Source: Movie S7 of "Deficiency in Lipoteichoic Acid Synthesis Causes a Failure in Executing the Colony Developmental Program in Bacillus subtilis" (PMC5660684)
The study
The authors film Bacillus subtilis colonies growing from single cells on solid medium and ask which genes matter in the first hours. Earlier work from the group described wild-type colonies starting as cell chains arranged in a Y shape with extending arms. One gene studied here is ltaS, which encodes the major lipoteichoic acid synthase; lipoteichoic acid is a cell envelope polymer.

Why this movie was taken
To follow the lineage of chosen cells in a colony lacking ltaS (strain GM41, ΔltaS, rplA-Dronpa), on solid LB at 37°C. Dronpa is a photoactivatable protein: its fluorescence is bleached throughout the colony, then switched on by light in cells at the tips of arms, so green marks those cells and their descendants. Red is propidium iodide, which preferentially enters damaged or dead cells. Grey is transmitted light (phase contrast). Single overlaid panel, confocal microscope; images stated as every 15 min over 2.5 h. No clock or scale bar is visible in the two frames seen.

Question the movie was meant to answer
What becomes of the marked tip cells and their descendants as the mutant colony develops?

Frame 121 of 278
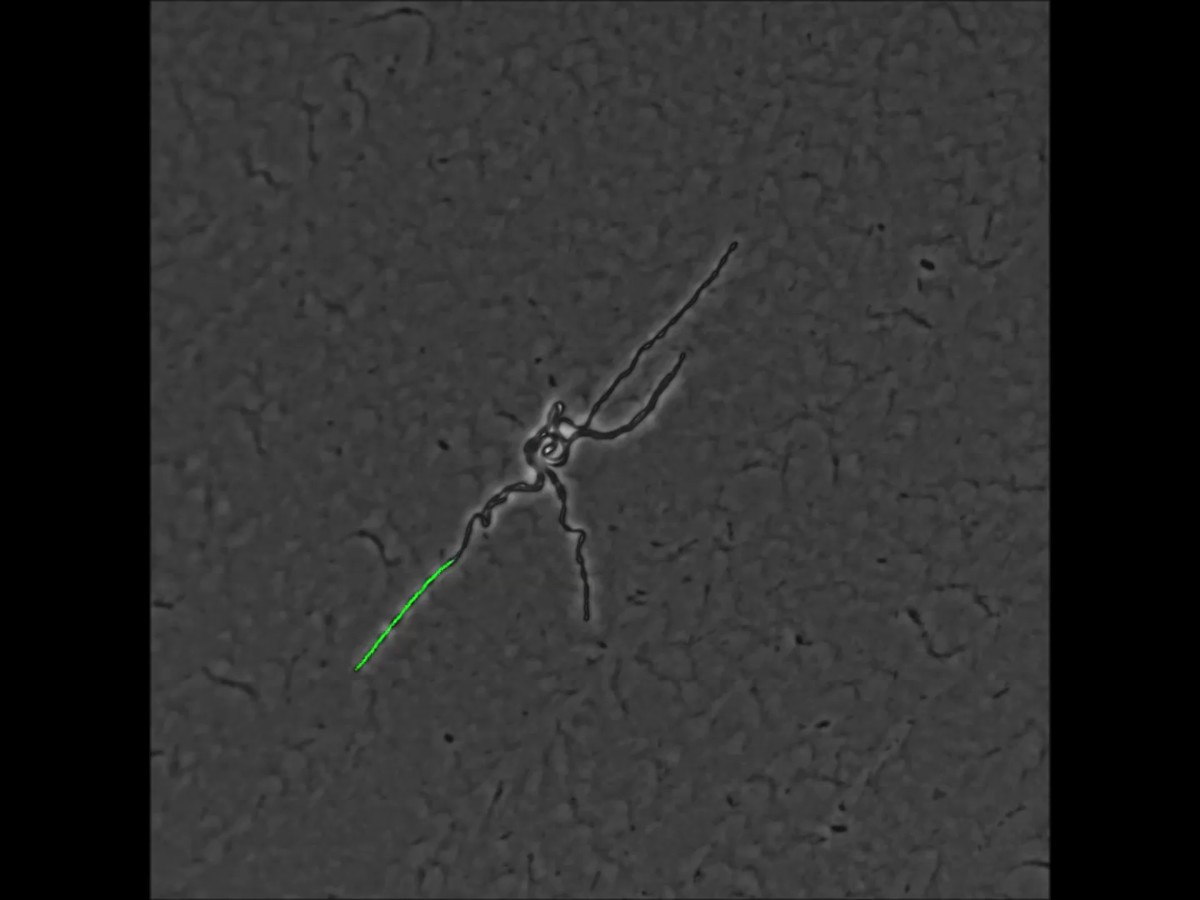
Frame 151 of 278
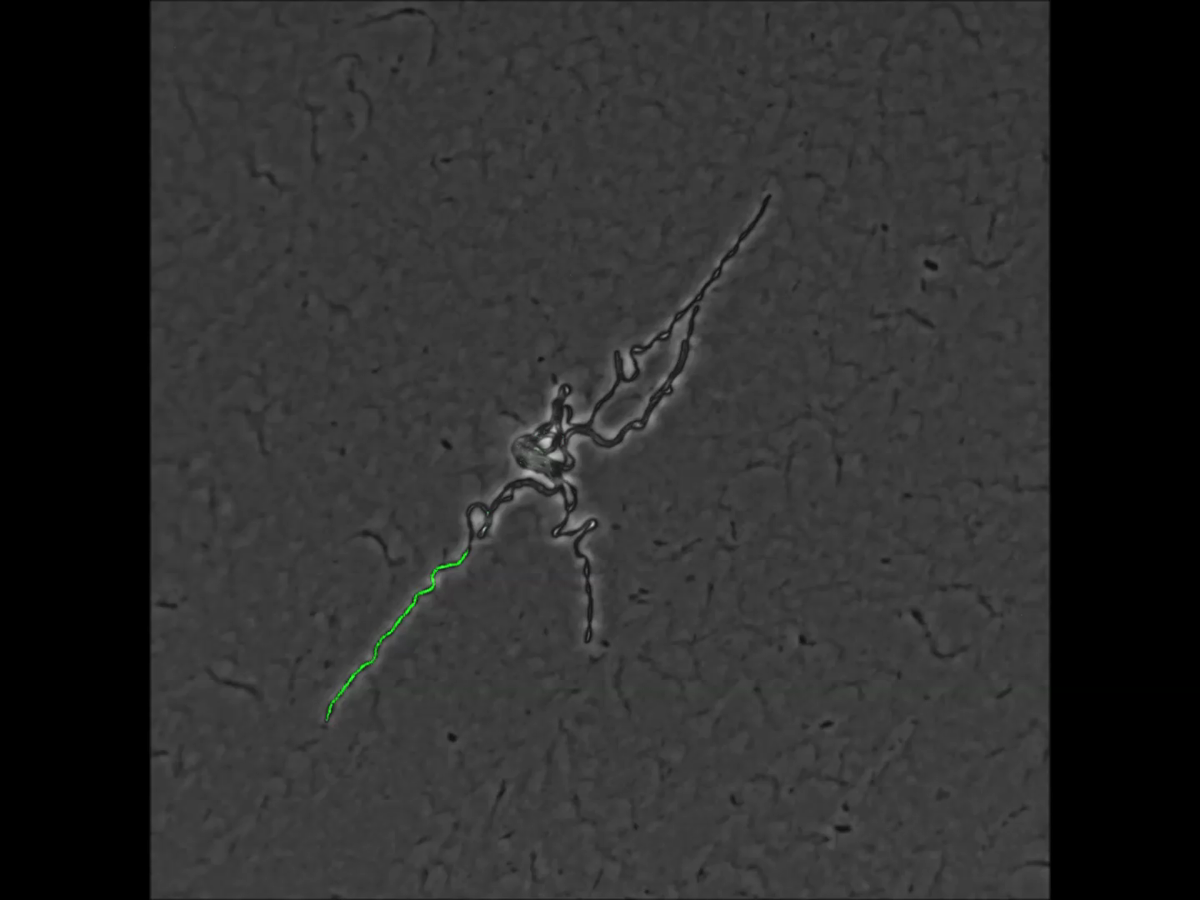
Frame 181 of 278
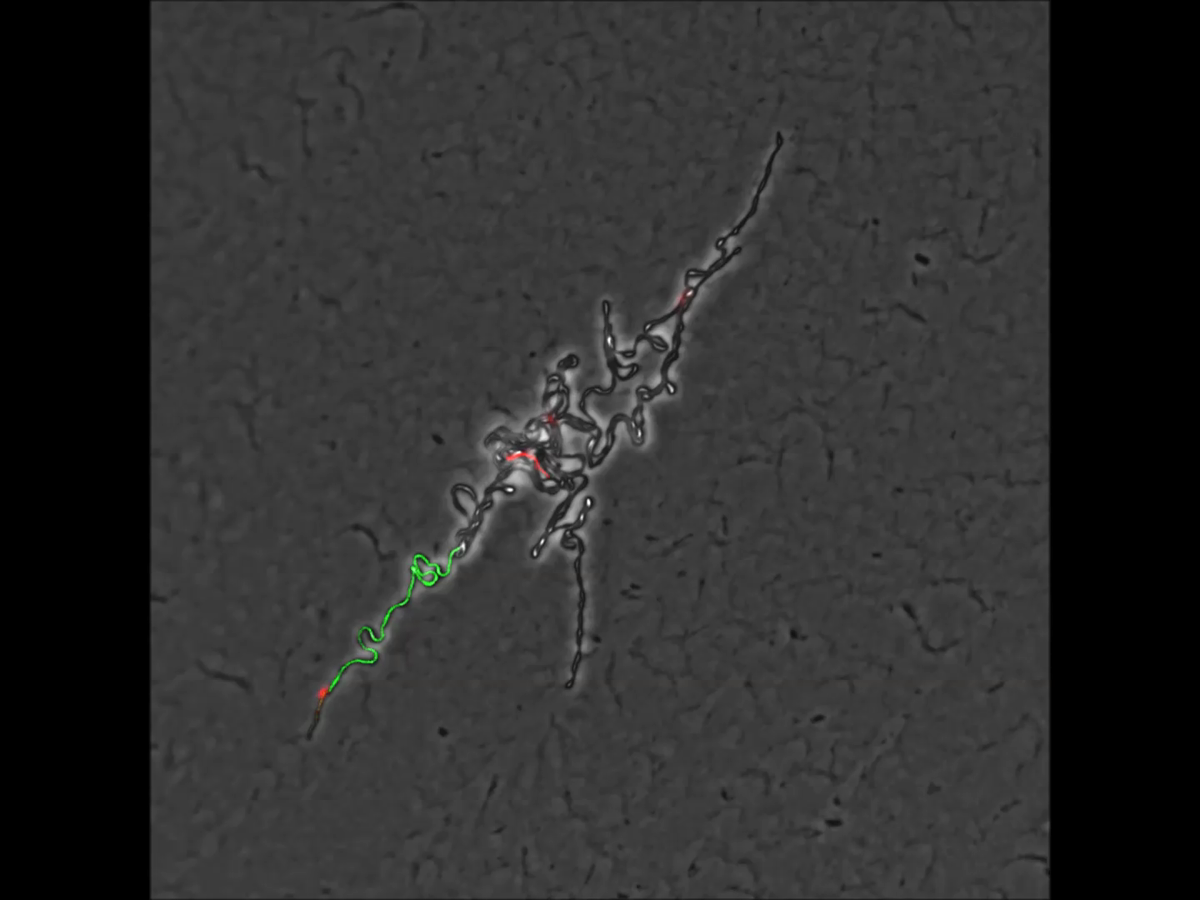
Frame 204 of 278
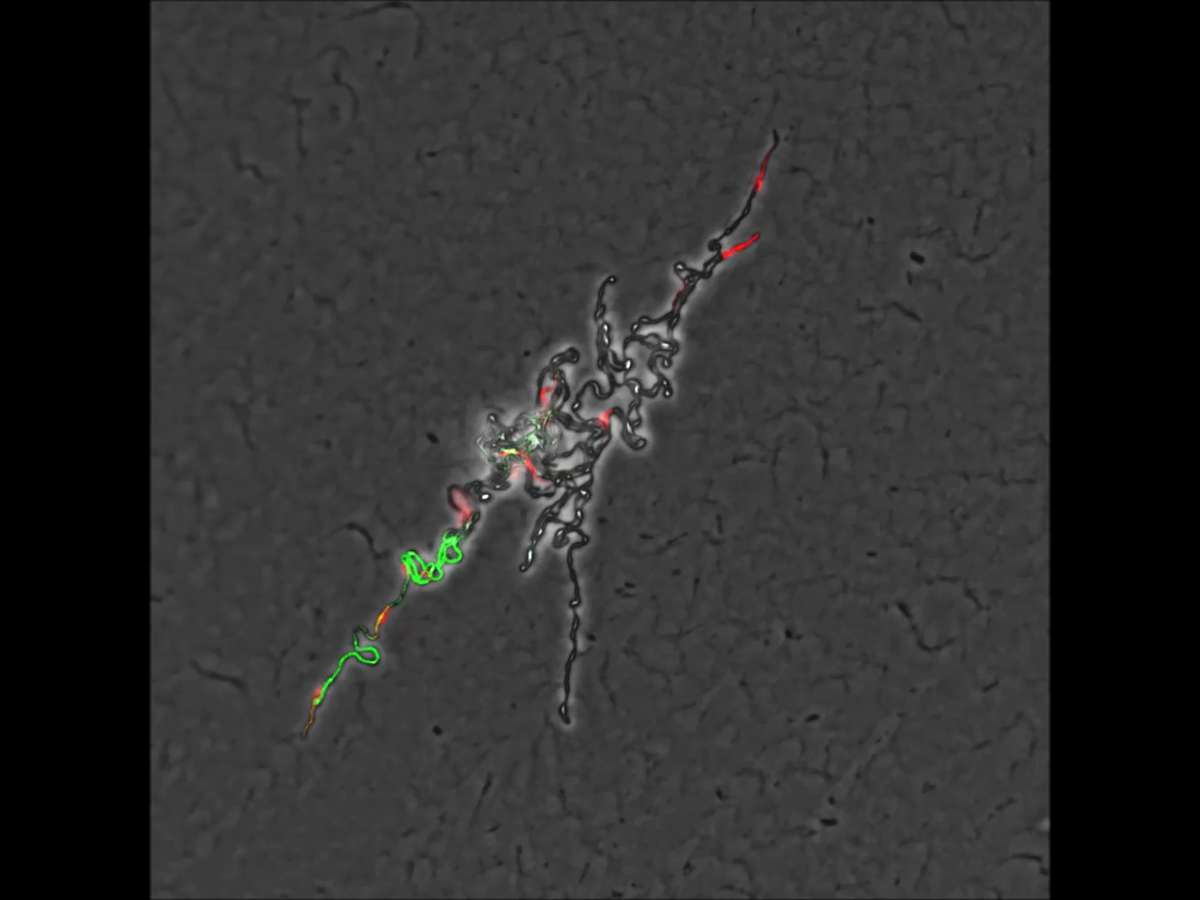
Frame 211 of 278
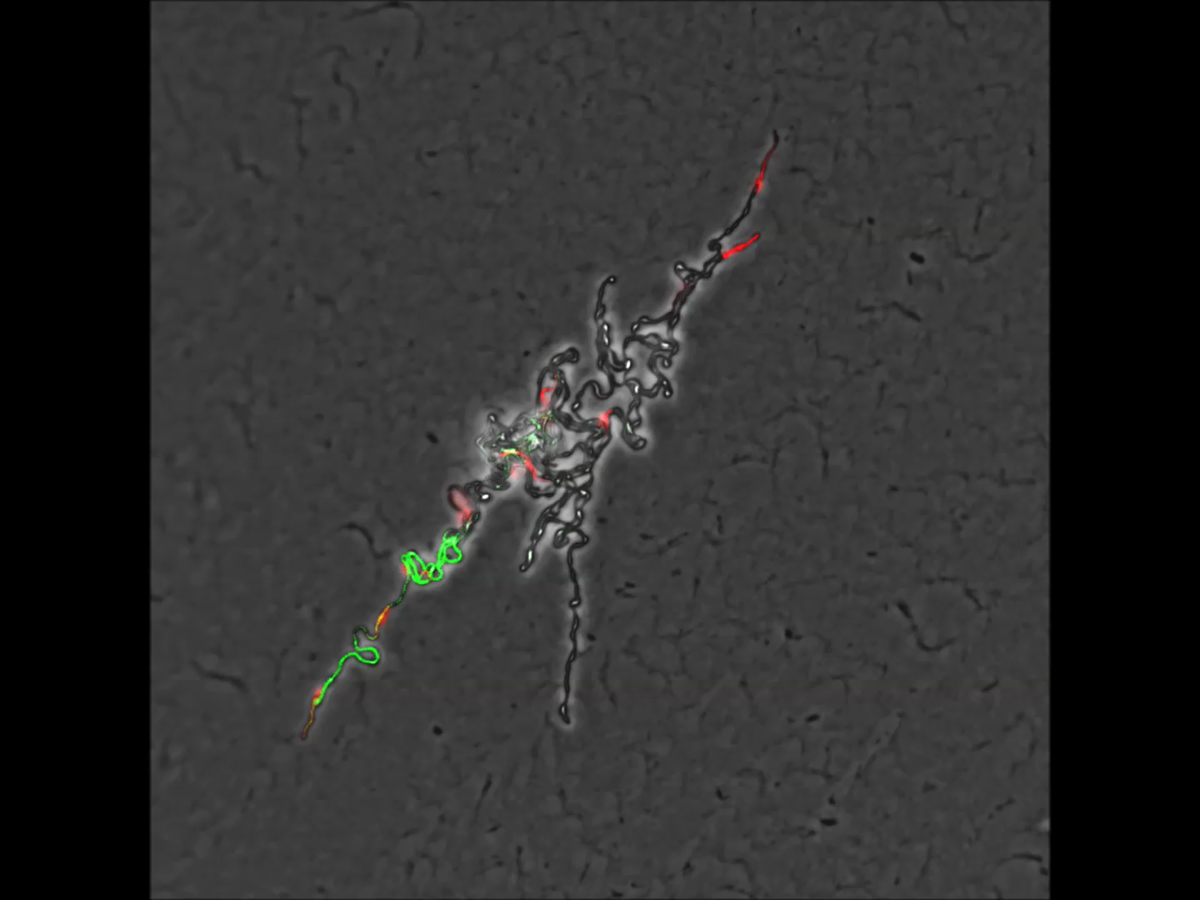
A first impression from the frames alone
The marked tip stops converting growth into advance one image before it shows damage. Seen: by frame 163 the whole segment is Dronpa-bright, free of propidium iodide and longer in contour, yet its tip has moved much less than in the previous step and the extra length sits in wide bends. Dye and Dronpa loss at the tip appear only by frame 181. Inference: mechanical failure of extension comes before detectable envelope failure, so a dead tip cannot be the first brake. Drag that rises with segment length, loss of turgor or growth in the outermost cells before dye can enter, or increased adhesion to the agar could do it.

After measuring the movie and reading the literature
Bacterial arm buckles and stalls before tip stains
In one colony of bacteria lacking a cell-envelope polymer, a marked growing arm folded and its tip nearly stopped advancing one image before a death dye was seen in the tip, but the tip cells were already fading, a stall did not reliably come first in other arms, and the cause was not tested.

What cannot be tested comes first: this file has no minute-scale imaging, no readout of turgor or adhesion, and no scale-matched wild-type arm with dye. The order of events can be seen; its cause cannot.

Arms of a Bacillus subtilis colony are cell chains that push their tips outward as they grow. In one marked arm of this ΔltaS colony the tip moved 54, 55, 61, 21 and then about 5 px between images, while the contour grew 51, 89, 149, 234, 308 px. The share of new length turned into reach fell from about 1.0 to 0.88 and 0.39. Propidium iodide appeared only in the next image. With ten images nominally 15 min apart, 'before' means one image.

Two details change. The failure is gradual: shallow bends appear one image earlier, and the arm behind is folded earlier still. And the tip was not uniformly bright: its distal 24 px had faded to 0.63-0.67 of the segment median at the stall. A wild-type tip also dims in its last 12 px, so fading is a hint, not proof.

Does it generalise? All 3 measured arms of this colony slowed; 2 then took dye and 1, the South arm, recovered undyed. In Movie S4 the left tip slowed from 95 to 58 px and then advanced 91 px in the interval in which it died; the right went from 65 to 50 px. The full pattern therefore repeats in 0 of 1 testable movie. Fig S4B also shows a straight arm at 170 min and a dead tip at 195 min. Buckling and tip death overlap, but neither is required for the other.

The likeliest cause, inferred, is chain mechanics: friction compresses a growing chain until it buckles, as measured in B. subtilis without this mutation (PMC6533293). The stretch from tip to first bend still lengthened 1.26-fold in the stall step, against 1.32 for the whole segment, which argues weakly against an arrested tip. Against a purely ordinary account, a wild-type marked segment stayed unfolded to 355 px, at possibly different magnification. Decline of the outermost cells remains a serious rival.

The source paper already states the order: 'fail to extend and subsequently perish' is this movie's legend, and its text and Figs 5C and S4C show curling without death. What remains is the measured order in one arm and a modest qualification of the paper's view that tip death is the main brake.

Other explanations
1. Sub-lethal decline of the outermost cells comes first and makes the tip a load (about 30%). For: distal green fell before dye in 3 of 3 dying tips whose green could be measured: S7 marked arm 0.70 then 0.63; S4 left 0.54 then 0.45; S4 right 0.69, where the image before was already 0.74. Against: the 1 wild-type tip measured fell to 0.39 in its last bin without visible death, so last-bin dimming is not specific; tip-to-first-bend length grew x1.26 in the stall step; folds also form far from tips. Decisive test, minute-scale cell-by-cell elongation, cannot be run on this file.
2. Tip already dead between images, dye delayed (about 10%). For: 15 min sampling. Against: the distal stretch still lengthened and kept 0.63 of median Dronpa, versus 0.03 once dyed.
3. Obstacle or local adhesion ahead of the tip (about 5%). For: small dark mark beyond the tip at image 147. Against: the NE arm also slowed in that step and the South arm was already slow.
4. Light damage from Dronpa activation or re-bleaching (about 5%). Against: the non-activated NE arm slowed and took dye; S4 tips, without Dronpa, die. Colony-wide re-bleaching light is not excluded for S7.
5. Drift or repeated frames: excluded as cause of the stall. Focus may contribute to dimming.
The probabilities overlap.

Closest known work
Nearest, opened: PMC5660684 (source). Same: fail to extend, then perish; curling without death. Differs: not quantified; death held to be the main cause.
PMC6533293, 'Emergence of active nematics in chaining bacterial biofilms' (opened by passages). Same: live B. subtilis chains buckle locally through friction, and arms repeat it. Differs: no ltaS mutant, no PI, lower temperature.
PMC13506060, bacterial chains buckling in liquid crystals (search opening only; not opened): similar mechanics, different medium.
PMC9973362, LTA and LytE in B. subtilis (search opening only; not opened): a lead on envelope failure, not arm mechanics.
Mamou et al. 2016, tip-cell killing giving small colonies: known only as cited in the source; not found by search.
Left as new: only the numbers for one arm and an unproven hint of fading before dye.

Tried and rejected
Green-threshold tip: fails at image 192 because the dead end loses green; replaced by path tracing. Raw red-blue maps: compression speckle, so width-integrated profiles were used. Tracing past about 230 px at image 192: segment crosses itself, so whole-contour growth for 170-192 is not reported. Micrometres: no scale in the movie, and Fig 5C is a different colony. Rule 'stall predicts tip death': rejected. Of the 4 measured tips that took dye, both S7 tips (marked, NE) had slowed clearly beforehand; S4 left slowed and then rebounded to 91 px; S4 right has only one earlier step. The undyed South arm slowed and recovered. S4 drift-corrected steps (hand-computed): left 79, 95, 58, 91 (dye), 6 px; right about 65, 50 (dye).

